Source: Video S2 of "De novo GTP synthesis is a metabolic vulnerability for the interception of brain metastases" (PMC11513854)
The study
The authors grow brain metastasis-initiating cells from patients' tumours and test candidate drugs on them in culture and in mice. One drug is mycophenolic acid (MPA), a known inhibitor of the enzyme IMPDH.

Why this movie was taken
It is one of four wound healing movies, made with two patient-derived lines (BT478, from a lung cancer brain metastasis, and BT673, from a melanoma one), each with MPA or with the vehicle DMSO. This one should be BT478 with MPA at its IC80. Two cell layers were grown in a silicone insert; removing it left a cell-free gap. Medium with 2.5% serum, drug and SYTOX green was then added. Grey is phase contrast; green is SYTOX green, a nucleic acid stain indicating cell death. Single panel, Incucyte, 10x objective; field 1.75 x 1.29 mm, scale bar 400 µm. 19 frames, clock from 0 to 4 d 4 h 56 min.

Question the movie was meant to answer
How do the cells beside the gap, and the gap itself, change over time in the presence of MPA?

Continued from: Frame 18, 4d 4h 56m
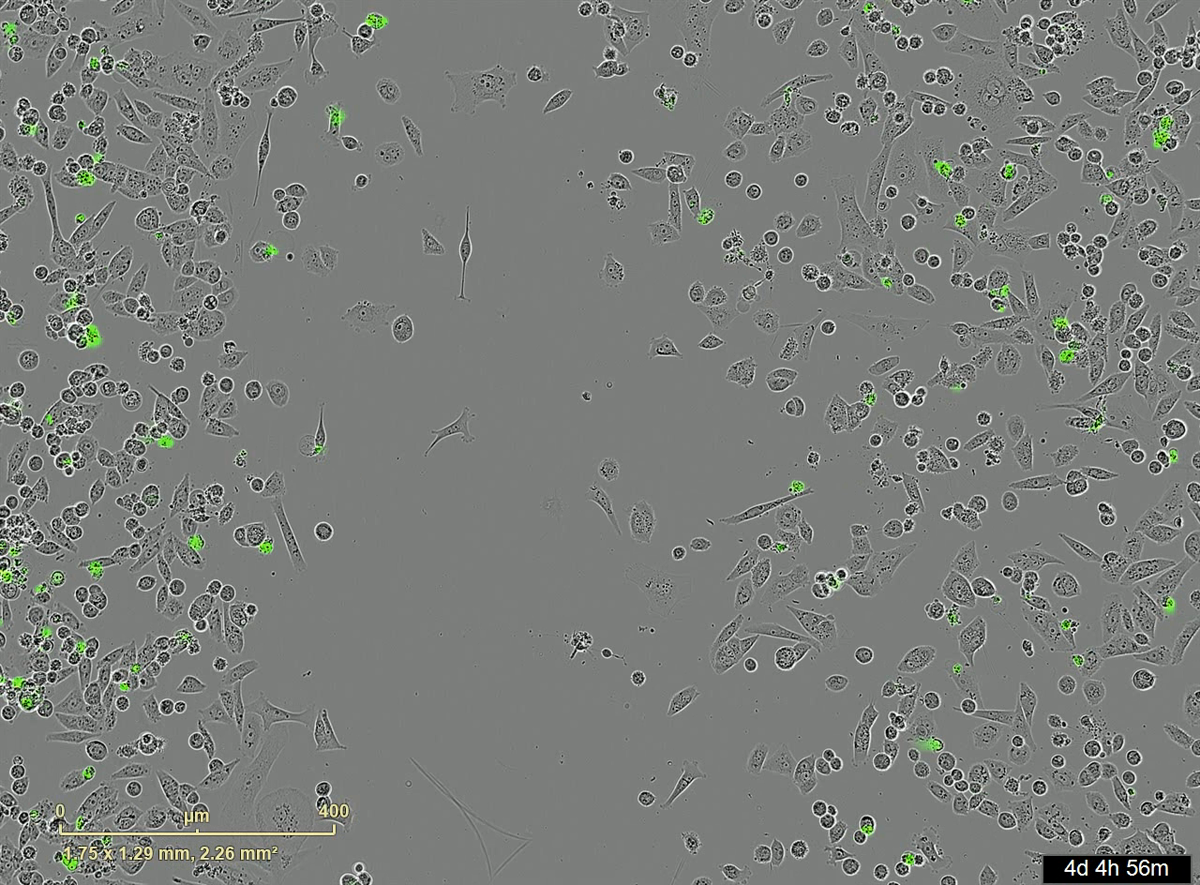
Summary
These tumour cells, probably lung-derived BT478 in MPA, closed the gap only partly and then stalled. MPA blocks IMPDH, so it should reduce the GTP available for small GTPases and nucleic acid synthesis, but this movie measures neither GTP nor its targets. At 0 h many cells were round; through about 17 h they mainly flattened, so adhesion and actin assembly still worked. Both margins then crept inward until about 2 d 5 h, with single scouts ahead of them; the boldest covered roughly 230 µm, released its tail and probably came back by 2 d 23 h. After that the margins hardly moved. The initially sparse layer filled in, whereas the dense layer lost some cover late as more of its cells rounded up. Several cells beside the gap divided, though some pairs seemed to merge again. SYTOX-positive objects stayed near 20–30 until about 2 d 17 h, then rose to about 70, scattered among many unstained cells.

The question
Partly answered. The cells beside the gap spread, crept inward, sent out scouts and divided, but the advance faded. Measured where cell cover falls below 30%, the gap narrowed from about 0.87 to 0.62 mm in the first 53 h (roughly 5 µm/h) and only to 0.56 mm in the next 48 h (about 1 µm/h). The frames at 0 h, 2 d 5 h and 4 d 5 h show this best. In the companion movie, probably the same line in DMSO, the gap closed at about 2 d 17 h to 3 d, with the cells confluent by 4 d 5 h. That fits slower closure in MPA, but its gap began narrower (about 0.63 mm) and its layers almost twice as covered, and neither movie is labelled. SYTOX staining per covered area was lower here than there, so death alone is a poor explanation.

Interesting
1. Closure runs for two days and then stalls, while scouts protrude far and reverse. GTP may become limiting for Rac: in other cancer cells IMPDH2 supplies GTP near RAC1 in protrusions [PMC8526568], and IMPDH inhibition lowers Rac1 activity and wound closure in Rac1-mutant melanoma [PMC13622192, preprint]. Low serum and sparse plating are alternatives. Confidence is moderate for the behaviour, low for the cause. Test: match density, then track cells every 10 min in DMSO, MPA, and MPA plus guanosine, with a Rac activity sensor.

2. Several dividing-looking pairs became one cell again: a flat straggler by 1 d 23 h, a dumbbell in the last 6 h and the paired stragglers at the end. RhoA-GTP builds the contractile ring [PMC6784142], so GTP shortage could weaken cytokinesis. Other pairs did separate. I am fairly sure cells divided, unsure about failed cytokinesis. Test: label nuclei and membranes, follow lineages, and compare binucleation with and without guanosine.

3. Living cells hold stained remains: one carried a fading body for days before turning ragged itself, and a spindle dragged a stained spot and pale ghost while remodelling. They might engulf dead neighbours and salvage their purines, bypassing MPA. Confidence is low; mere sticking is possible. Test: feed pH-sensitive labelled corpses, use confocal imaging, then trace isotope-labelled purines.

